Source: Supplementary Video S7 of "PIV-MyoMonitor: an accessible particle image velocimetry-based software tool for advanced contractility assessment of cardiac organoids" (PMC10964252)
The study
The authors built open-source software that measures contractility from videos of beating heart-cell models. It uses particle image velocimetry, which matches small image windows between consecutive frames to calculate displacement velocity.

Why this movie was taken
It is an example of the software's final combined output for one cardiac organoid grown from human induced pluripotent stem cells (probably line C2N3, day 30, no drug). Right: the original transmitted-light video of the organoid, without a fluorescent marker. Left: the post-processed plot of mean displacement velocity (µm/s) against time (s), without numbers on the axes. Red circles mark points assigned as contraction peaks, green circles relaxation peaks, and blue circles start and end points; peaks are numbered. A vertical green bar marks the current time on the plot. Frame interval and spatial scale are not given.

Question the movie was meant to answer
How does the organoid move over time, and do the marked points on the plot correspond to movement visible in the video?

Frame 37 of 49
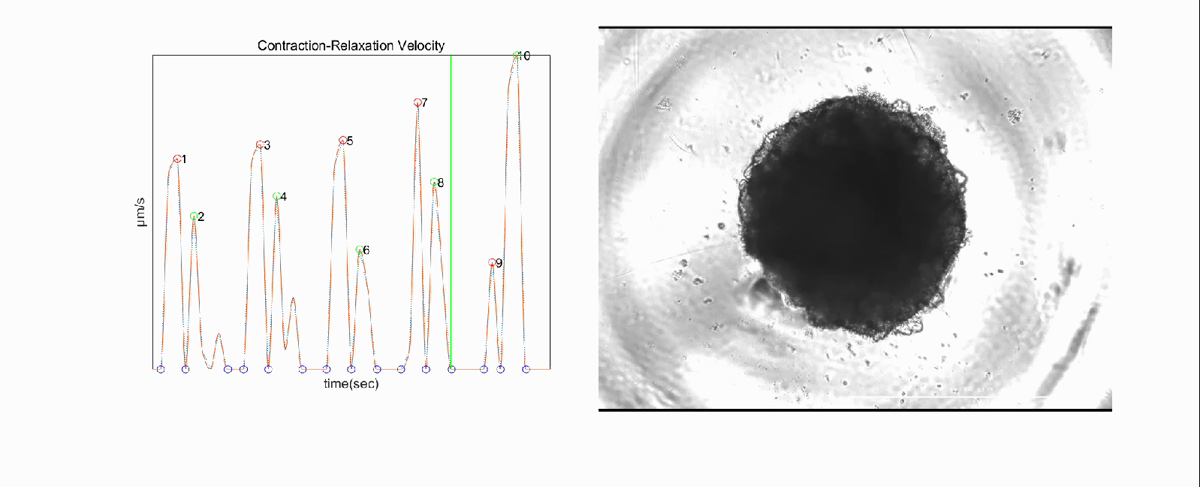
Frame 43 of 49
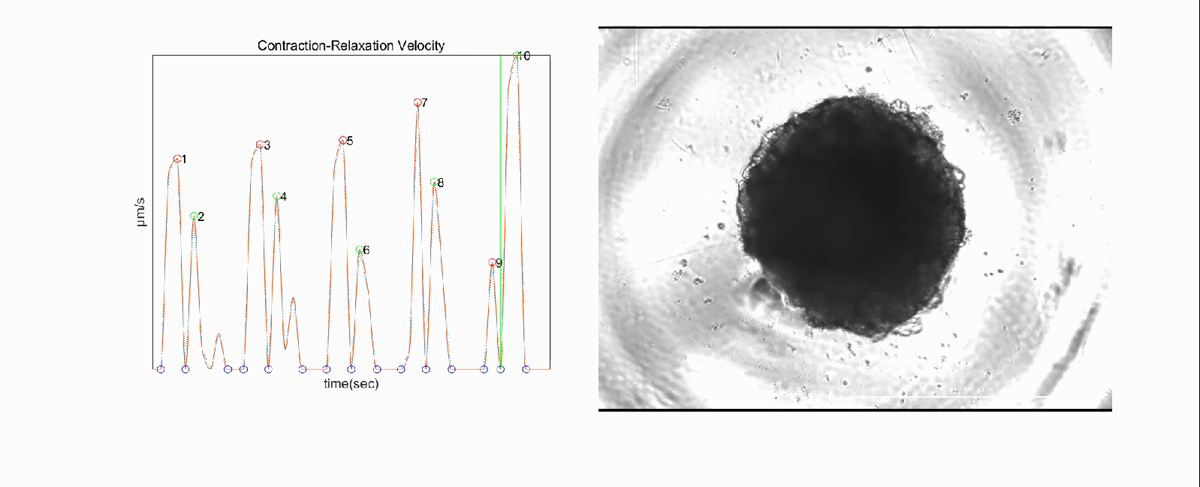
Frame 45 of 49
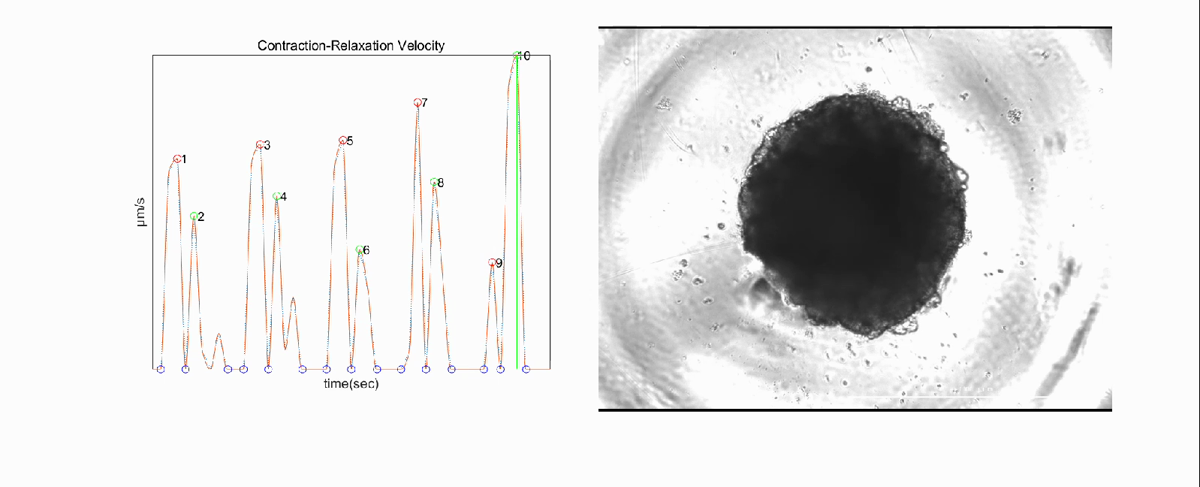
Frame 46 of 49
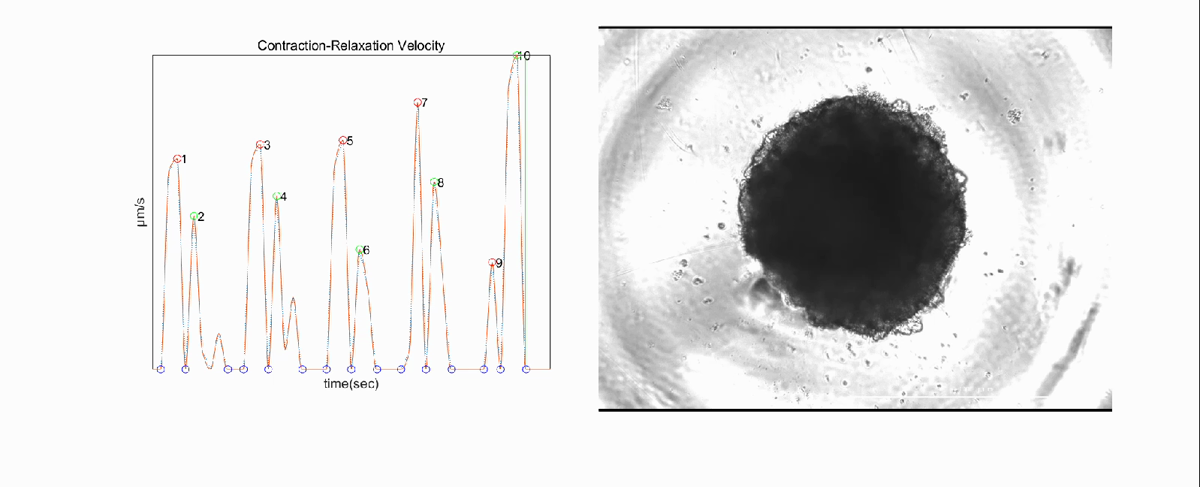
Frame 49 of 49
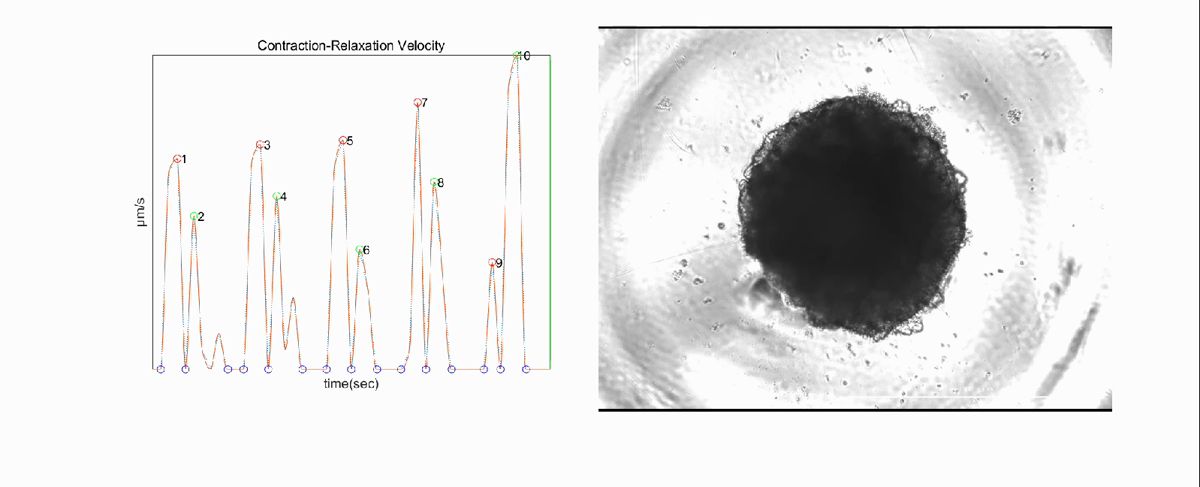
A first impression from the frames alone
Peak 10, labelled relaxation, also contains the second half of a contraction. Peak 9 covers only the first sideways shift (frames 42-43). After a repeated image, the blister flank and top move outward and the lower edge is pulled in (frames 44-45), the same late contraction step as in beats one to three. Recoil comes only at frames 45-46. The shoulder of peak 10 is therefore contraction and its top is recoil, so this beat's contraction-to-relaxation speed ratio is inverted by the splitting of the trace. A repeated frame is the likely cause.

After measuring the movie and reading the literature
A frozen video frame mislabels one heartbeat
In one of five plotted beats of a lab-grown heart organoid, a frozen video interval falls in the middle of the outward movement, so the software splits that movement and counts its larger second half, together with the recoil, as "relaxation".

What was not tested comes first: the authors' code was not run with the repeat removed, shortening was not shown, and two other organoids gave no usable test. The claim covers one beat of five in one recording.

The organoid beats by rocking. In beats one to three the rim shifts left, then the top and upper-right flank swing outward while the lower edge is drawn in, and then everything recoils. Steps are about 1.8-2.0, 1.7-2.0 and 1.2-1.4 px, with directions repeating at cosines of 0.97-0.99.

Beat five keeps this order. The rim moves 1.38 px at frames 42-43, is still at 43-44 (0.02 px), moves 2.05 px at 44-45, and 1.72 px at 45-46. Step 44-45 resembles the second outward step of beat one (cosine 0.82) and opposes its recoil (-0.91); distance from rest grows from 1.43 to 2.14 px. Recoil is 45-46. Against this, the sideways part of the movement already reverses at 44-45, so the refuter is met for one component only.

On the plot, 42-43 is peak 9 (red), 43-44 the zero, 44-45 the shoulder of peak 10 and 45-46 its top. The green "relaxation" peak thus contains the larger outward step. The plotted contraction-to-relaxation ratio is about 0.34, against 1.3-1.9 in beats one to four; signed labels restore it to 1.19, near their 1.29-1.69.

The likely cause is a repeated image. Rim change at 43-44 is 0.09 grey levels, against 4.5-6.2 beside it. Similar pairs supply the zero in the other four beats, where they fall after the outward movement; without them no beat of five has a zero at the turn. In Video8, from the same recording, freezes fall between the two outward steps in 3 of 7 two-step beats. Against: the beat-five pair in Video8 differs by 0.47, more than its clearest repeats (0.01-0.05), so a file repeat is inferred rather than proved, and a real pause is not fully excluded. Either way the label is wrong.

The paper plots the trace in Fig. 2B, and low outliers in velocity, duration and force fit beat five. Without the 9.8 um/s value the mean would be about 21 rather than 18.96 um/s (my arithmetic). Text and Figs 1-5 do not mention repeats or the inversion; Supplementary Figures S1-S4 were unavailable. MUSCLEMOTION recommends more than 70 frames per second and notes its lack of direction, so the general weakness is known. What remains new is this instance: a software and sampling artefact, not new heart biology.

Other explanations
1. Real pause in a two-stage beat (about 10% as the cause of the freeze; it would not rescue the label). For: the Video8 pair 42-43 differs by 0.47, similar to some resting pairs, and so do 14-15 and 24-25 (0.65, 0.52). Against: flow there is only 0.04-0.05 px; later freezes between the same two steps are near-exact (52-53: 0.14; 72-73: 0.01); 4 of 7 two-step beats have no pause there.
2. 44-45 is relaxation, so the label is right (about 5%). For: sideways shift partly reverses, projection toward rest 0.30. Against: total displacement rises 1.43 to 2.14 px and the cosine with recoil is -0.91. If every second step were relaxation, peaks 1, 3 and 5 would be mixed instead.
3. Compression or tracking error (about 1%). For: keyframe jumps about every 9 frames, including 45-46. Against: Video8, encoded separately, gives 1.52, 0.04, 2.33, 1.95 px.
4. Operator choice in the manual start/end step may contribute to the labels, but the raw Video4 trace already has the split.

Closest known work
PMC10964252 (source, opened): same trace and outliers plotted; neither cause nor mislabel stated.
PMC5805275 MUSCLEMOTION (opened, relevant passages), the nearest other paper: recommends more than 70 frames per second to sample the fast upstroke, and says lack of vector orientation makes contraction direction hard to assess. Same: undersampling and unsigned speed are known weaknesses. Left as new: only this specific instance, a frozen frame swapping contraction and relaxation in a published example.
PMC10799933 (not opened, abstract only): software comparison on cells and cardioids; whether it covers repeats is unknown.
PMC7511828 (not opened): motion direction in monolayers, a different question.

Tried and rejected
Automatic digitising of Video4 failed because my reader caught the plot frame; its correlations with flow (0.115, 0.017, -0.062) are void, so plot heights are read by eye. Region-wise phase correlation failed on a library argument; sector flow replaces it. Video3: steps 23-24 and 34-35 point toward frame 1 (cosines 0.99, 0.94) and seem to fall inside red-labelled peaks, but frame 1 is a poor rest reference (start-up jump 0.67 px and drift), so not counted. Video15: many near-identical pairs, signed motion not measured. Projected dark area went against a simple shortening account: it fell at 44-45 (37025 to 36572) but did not recover at recoil (36464), so area did not separate the phases. I withdraw my earlier use of beats 7 and 9 against a real pause: they have one outward step, so they are not comparable.

